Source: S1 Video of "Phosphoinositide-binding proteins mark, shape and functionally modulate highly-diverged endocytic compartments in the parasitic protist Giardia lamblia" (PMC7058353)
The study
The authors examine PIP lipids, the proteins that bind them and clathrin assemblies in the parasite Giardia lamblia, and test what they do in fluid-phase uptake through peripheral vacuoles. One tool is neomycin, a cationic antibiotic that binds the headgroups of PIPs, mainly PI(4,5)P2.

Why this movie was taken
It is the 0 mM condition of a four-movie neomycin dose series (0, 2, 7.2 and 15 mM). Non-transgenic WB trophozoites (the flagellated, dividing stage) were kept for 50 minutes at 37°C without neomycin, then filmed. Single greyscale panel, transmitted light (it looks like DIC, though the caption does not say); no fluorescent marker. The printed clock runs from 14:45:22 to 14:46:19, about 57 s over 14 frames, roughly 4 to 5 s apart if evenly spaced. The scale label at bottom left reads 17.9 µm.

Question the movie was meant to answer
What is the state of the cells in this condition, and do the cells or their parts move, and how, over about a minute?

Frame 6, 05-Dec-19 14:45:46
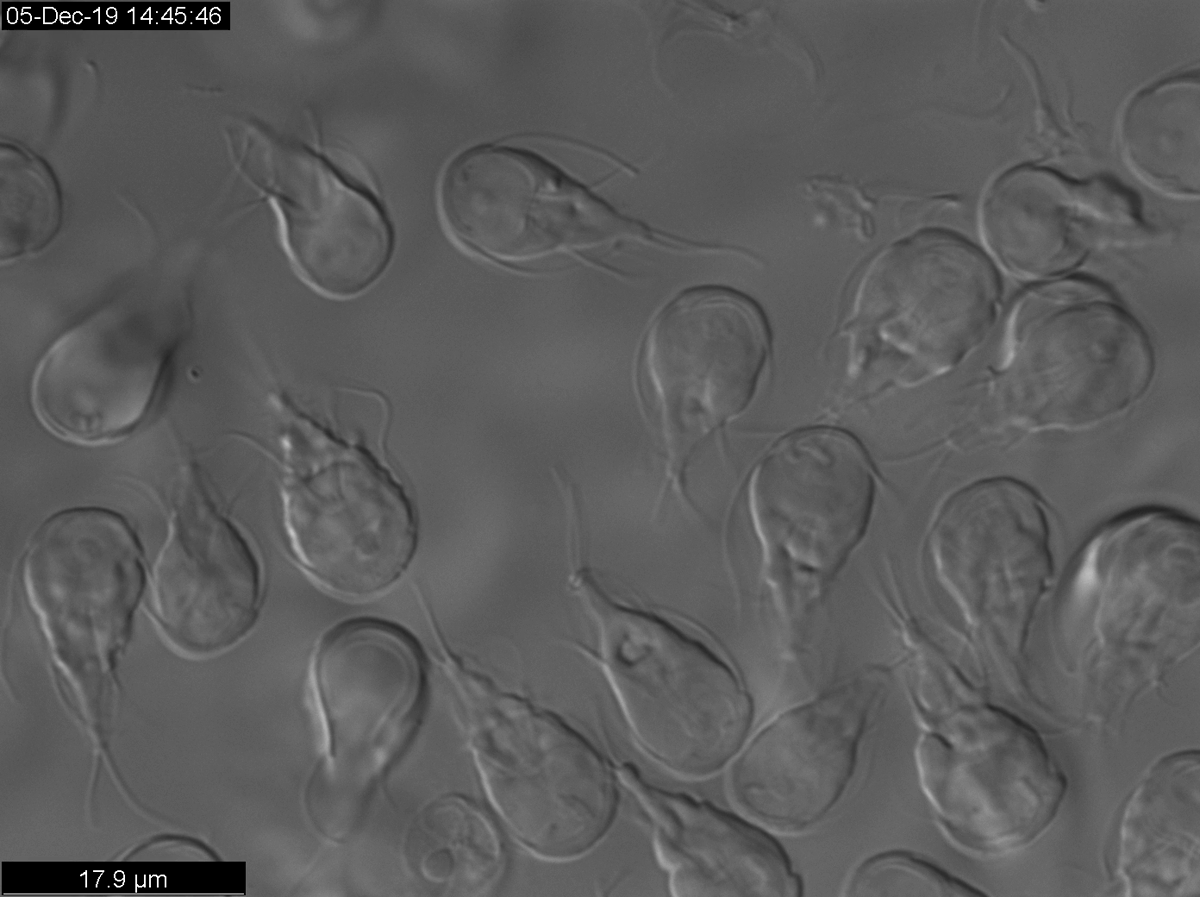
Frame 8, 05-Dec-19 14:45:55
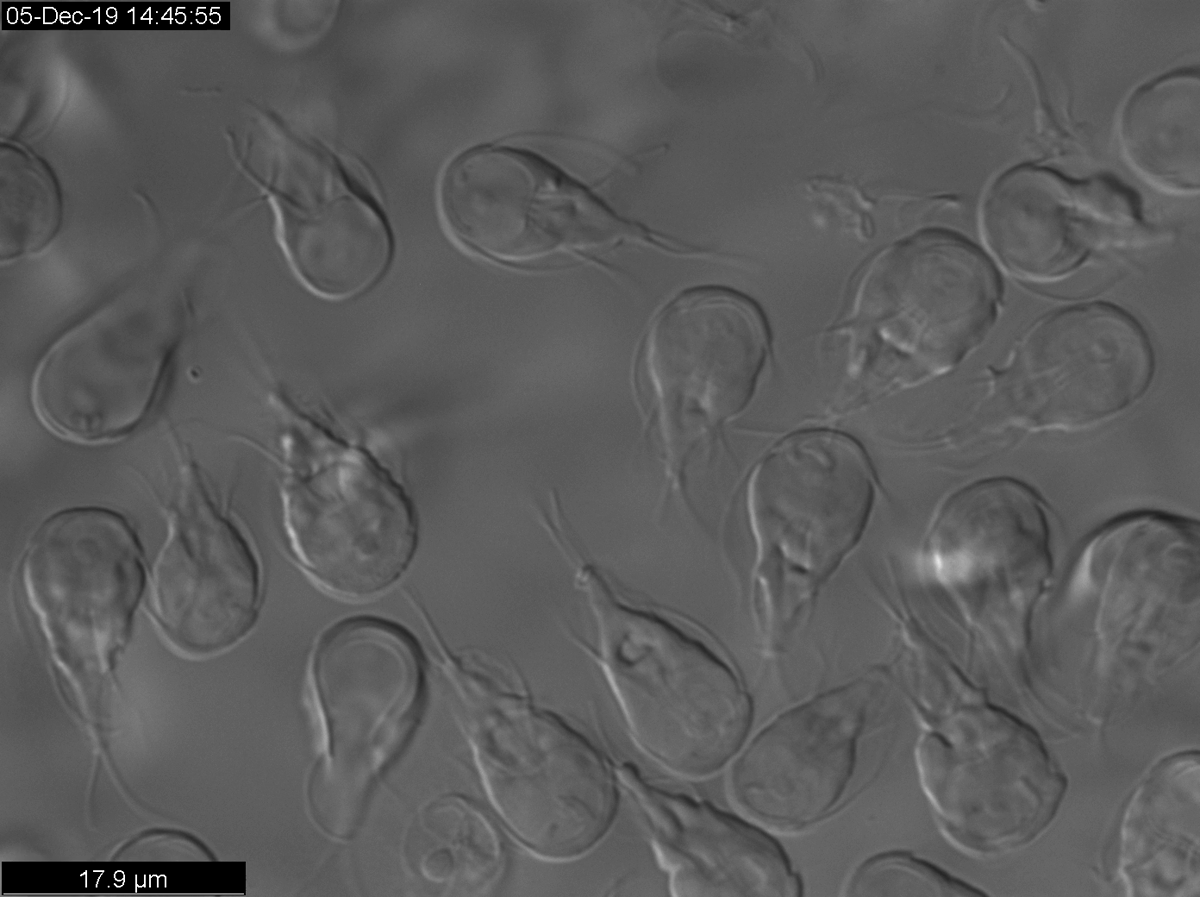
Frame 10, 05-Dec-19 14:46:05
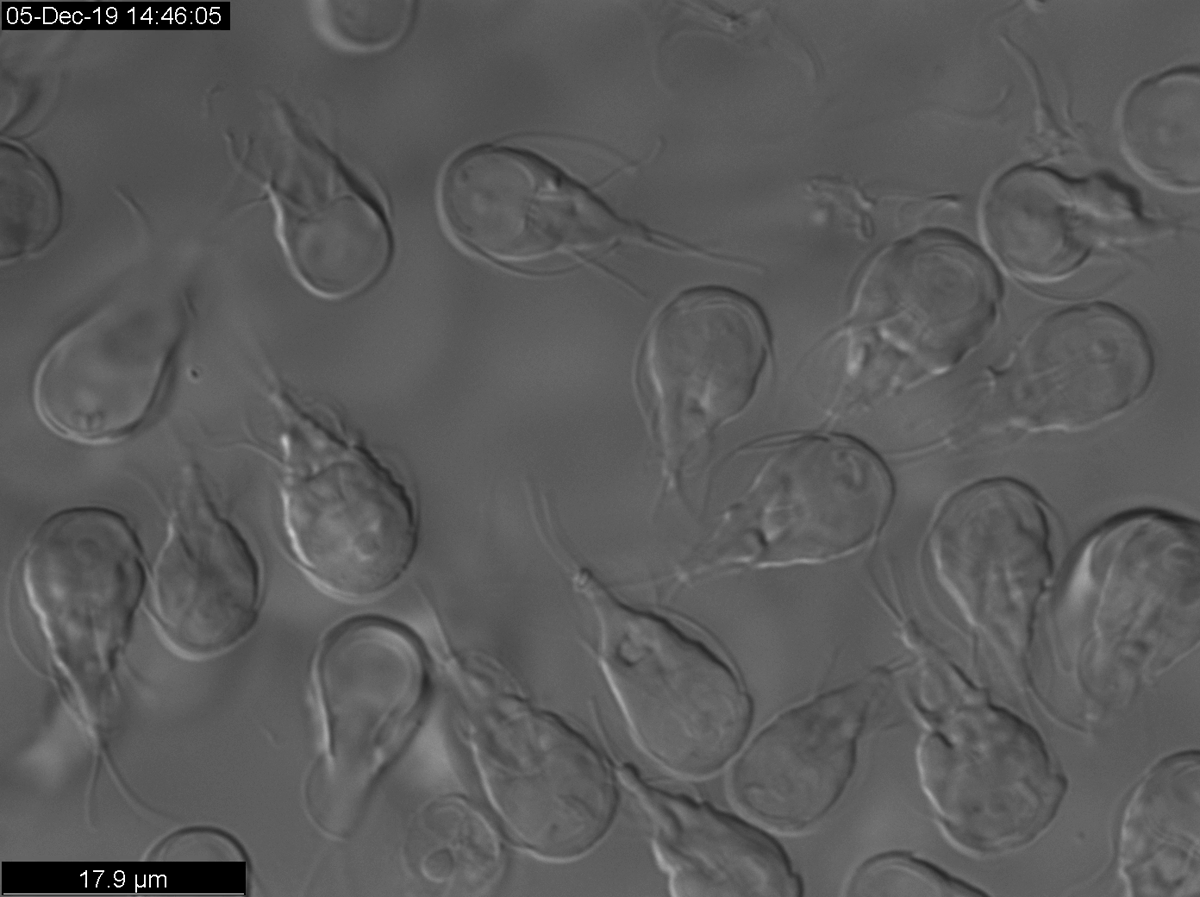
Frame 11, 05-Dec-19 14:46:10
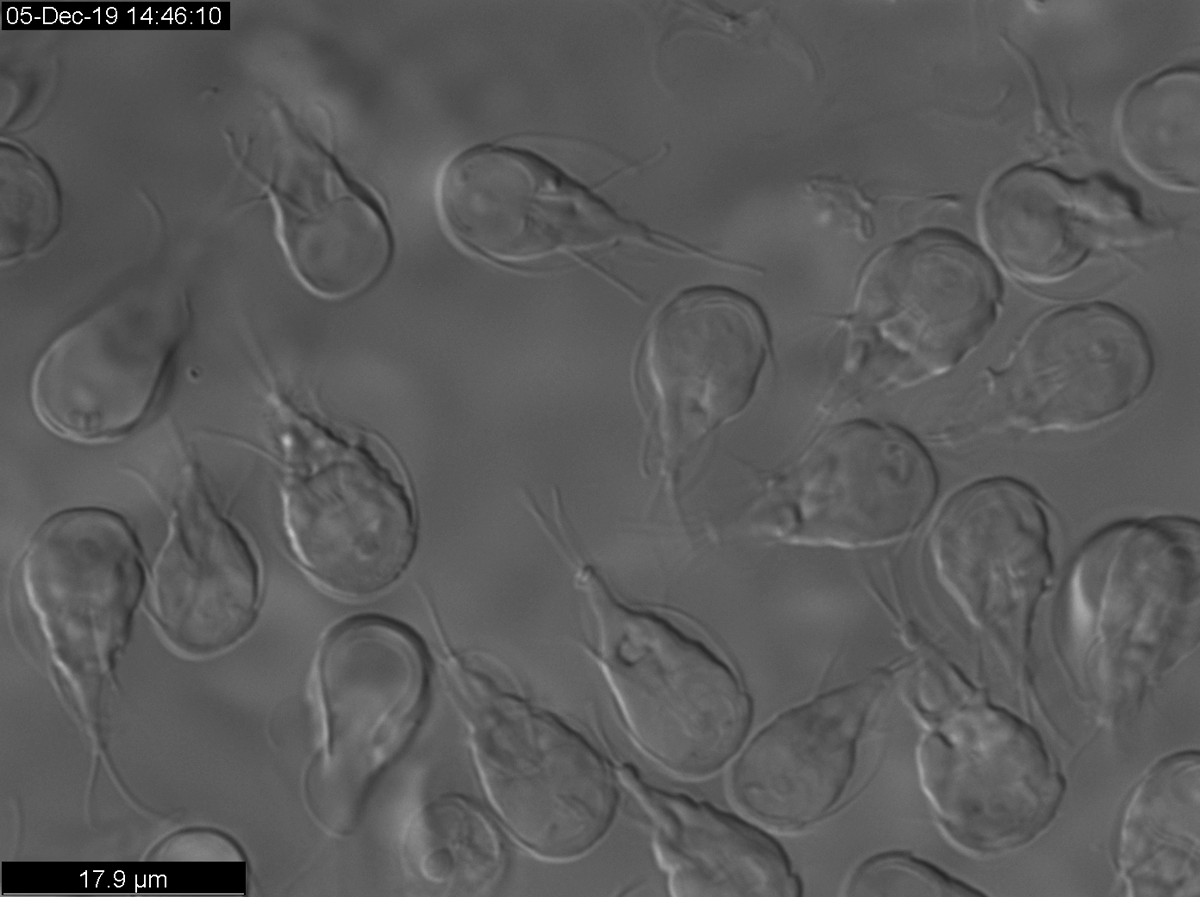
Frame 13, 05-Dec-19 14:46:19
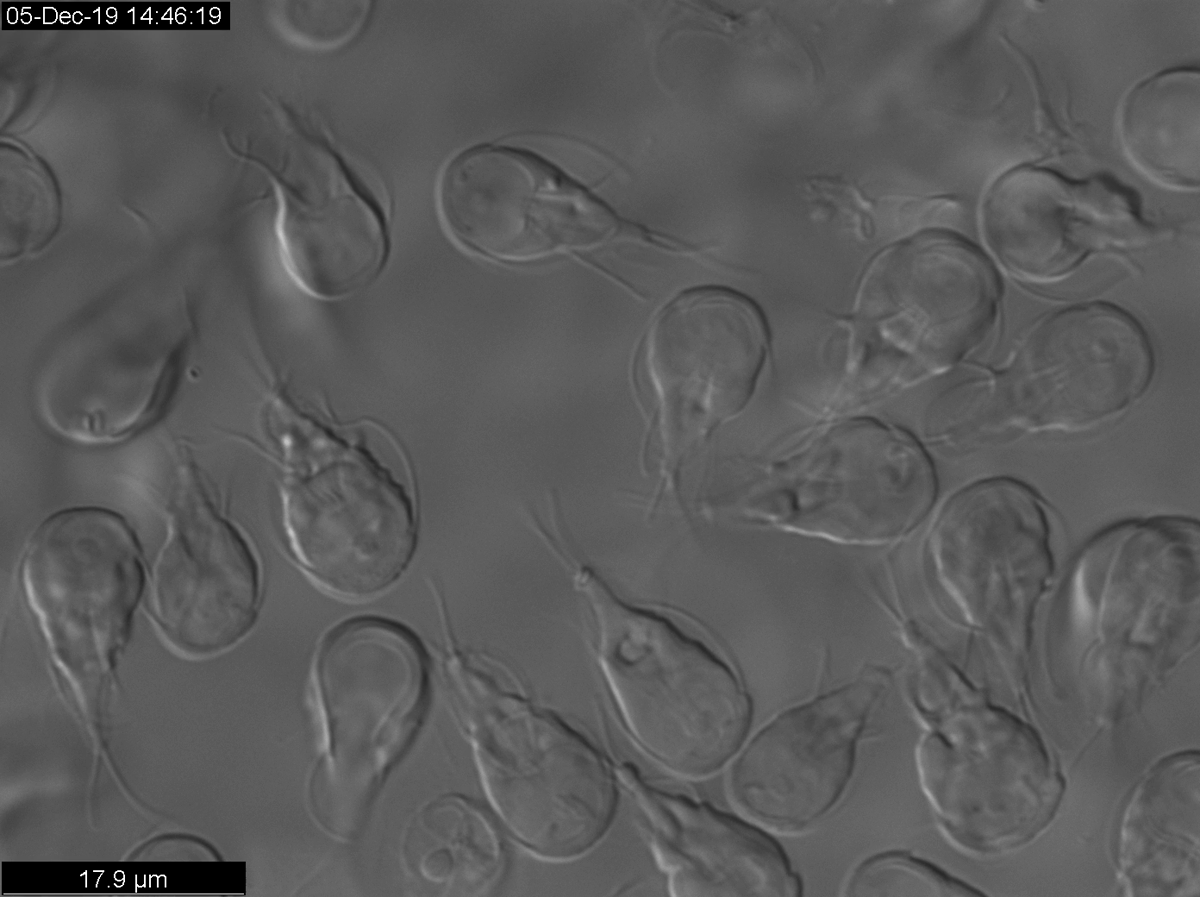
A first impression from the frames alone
A surface-held cell turns first, then advances, then stops beside a neighbour without leaving the focal plane. Seen: the cell slid about 1 µm forward early in the movie and then held. From frame 8 it turned clockwise, mostly by frame 10, then moved about 3 µm along its new heading by frame 11 and stopped against another cell. Its body stayed near focus while its tail blurred and its flagella fanned out. Known from other work: skimming on a weak disc seal occurs around attachment and detachment. Inference: separate turn and advance phases suggest that the cell can loosen its disc grip by degrees and reorient before translating, instead of detaching, swimming and reattaching. The 5 s sampling could hide a brief detachment.

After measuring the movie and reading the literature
Giardia cell swivels, then slides to a neighbour
In one untreated movie, one Giardia cell turned about 65 degrees nearly in place and then moved about 3 micrometres forward until it touched a still neighbour; this fits the loosely held "skimming" already described for this parasite, but a brief undetected lift-off cannot be ruled out.

The test this idea needs, imaging of disc contact at sub-second rate, cannot be run on this movie, and the evidence that the cell stayed on the glass is mixed. It is one event in one cell, of 15 in-focus cells tracked.

Giardia trophozoites grip surfaces with a ventral disc and can skim along them. Here a cell slid 1.2 µm by frame 3 and then held, within about 0.5 µm, until frame 8. Its heading then swung from 9 to 73 degrees clockwise by frame 12, 64 +/- 6 degrees in all. Between frames 8 and 10 it turned 43 degrees with about 1 µm net shift, though its midpoint went out and back by 1.3 and 1.5 µm. It then advanced 3.2 +/- 0.4 µm along its heading in one interval and stopped, rim to rim with a neighbour. That neighbour did not move, and 13 of 14 other cells stayed still. Drift is about 1 px. The movement is real, but about 20 degrees of the turn overlapped the advance, and registration was unreliable for frames 8 and 9.

Focus speaks partly against the first reader. At frame 11 one sector of the rim falls from about 9 to 6, as a 1 px blur would do, while the neighbour is steady; another sector does not dip. The tail is also least sharp then. This could be tilt, skimming or landing after a hop. I put skimming at about 50%, hidden detachment at 35% and an outside push or tug at 12%; these are judgements. A swimmer passed over the neighbour at frame 8 and may have been a trigger.

The order does not repeat. In-focus turning and shifting occurs in 3 of 3 neomycin movies, but 0 of 3 measured cells turned first: S2 advanced before most of its turn, S3 did both together, S4 did both within one interval. Those cells were treated, so they are imperfect controls.

The source paper says only that cells stay motile, with the movies added at review; Fig 3 has no motility data. Its live-imaging Methods include cold and oxygen exposure, which may weaken attachment if used here.

The idea itself is in print. House et al. 2011 reject on/off attachment, show contact made and lost by degrees, show rim and flange near the glass during skimming, and attribute rotation and skimming to different flagella. Later papers agree. What is left is a swivel-first order in one cell, which I did not find described and which this movie cannot establish. Interest is low.

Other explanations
1. Brief detachment, near-surface swim and resettling, most likely between frames 10 and 11: about 35%. For: sharpness dip at frame 11, comparable to ~1 px blur in one sector; intermittent attachment between swims is documented (PMC8805028). Against: only 3 µm travelled; the swivel was caught part-way and near focus twice.
2. Push, wake or tug from another swimmer or touching flagella: about 12%. For: an out-of-focus swimmer lay over the neighbour at frame 8, and flagella from the upper-right cell touch its front. Against: the cell directly under that swimmer moved <=0.08 µm; the advance follows the cell's own heading. A trigger role is not excluded.
3. Bulk flow or stage drift: <3%; 13 of 14 other cells still, drift ~1 px.
Cross-cutting caveat: the Methods for live imaging describe overnight oxygenation at 4°C, washing in PBS and a short recovery on a slide, for non-transgenic lines too; whether the neomycin series used it is not stated. Oxygen and cold are known to cause detachment (PMC3150270), so weak attachment from handling could underlie readings 1 and the best explanation alike.

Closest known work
Nearest: PMC3150270, House et al. 2011 (passages read), TIRF on glass. Same: attachment and detachment by degrees ('binary (on/off) conception of attachment is misleading'); skimming keeps disc rim and flange near the glass while the bare area lifts; rotational motility is attributed to anterior flagella and skimming to ventral flagella; skimming helps find a site. Differs: the passages read do not time a swivel before an advance or a stop at a neighbour. Left as new: only that single-cell order (n = 1).
PMC8986099 (passages read): early-stage cells 'can either skim the surface or remain stationary'; differs, knockdown under flow.
PMC9089883 (passages read): same staging, flange is the main contact while skimming.
PMC8805028 (passages read): DIC on epithelium, circular swimming with intermittent stops; cites circular pre-attachment movement on glass steered by bending of the caudal region. Differs: larger scale, epithelium.
PMC3243723: search result only, not opened.

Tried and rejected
Stage drift, bulk flow and neighbour recoil: not supported. Registration over the whole turn: only partly reliable, so hand landmarks with simulated 5 px error were used. Focus test, now checked against known blur: detects ~1 px blur, shows a dip at frame 11 in one sector, but depends on DIC direction and did not separate a blurred cell at (45,185) (3.9) from some sharp ones (3.8-4.2), so it cannot exclude or prove lift-off. Same order sought in S2, S3, S4: not found in 3 measured cells; low-ncc fits (S3 after frame 6, S4 frame 15 on) were discarded. A check's neighbour tracking stopped on an out-of-range box and was rerun in a check. Not run because the data cannot support it: contact imaging, sub-second tracking, a second untreated movie.

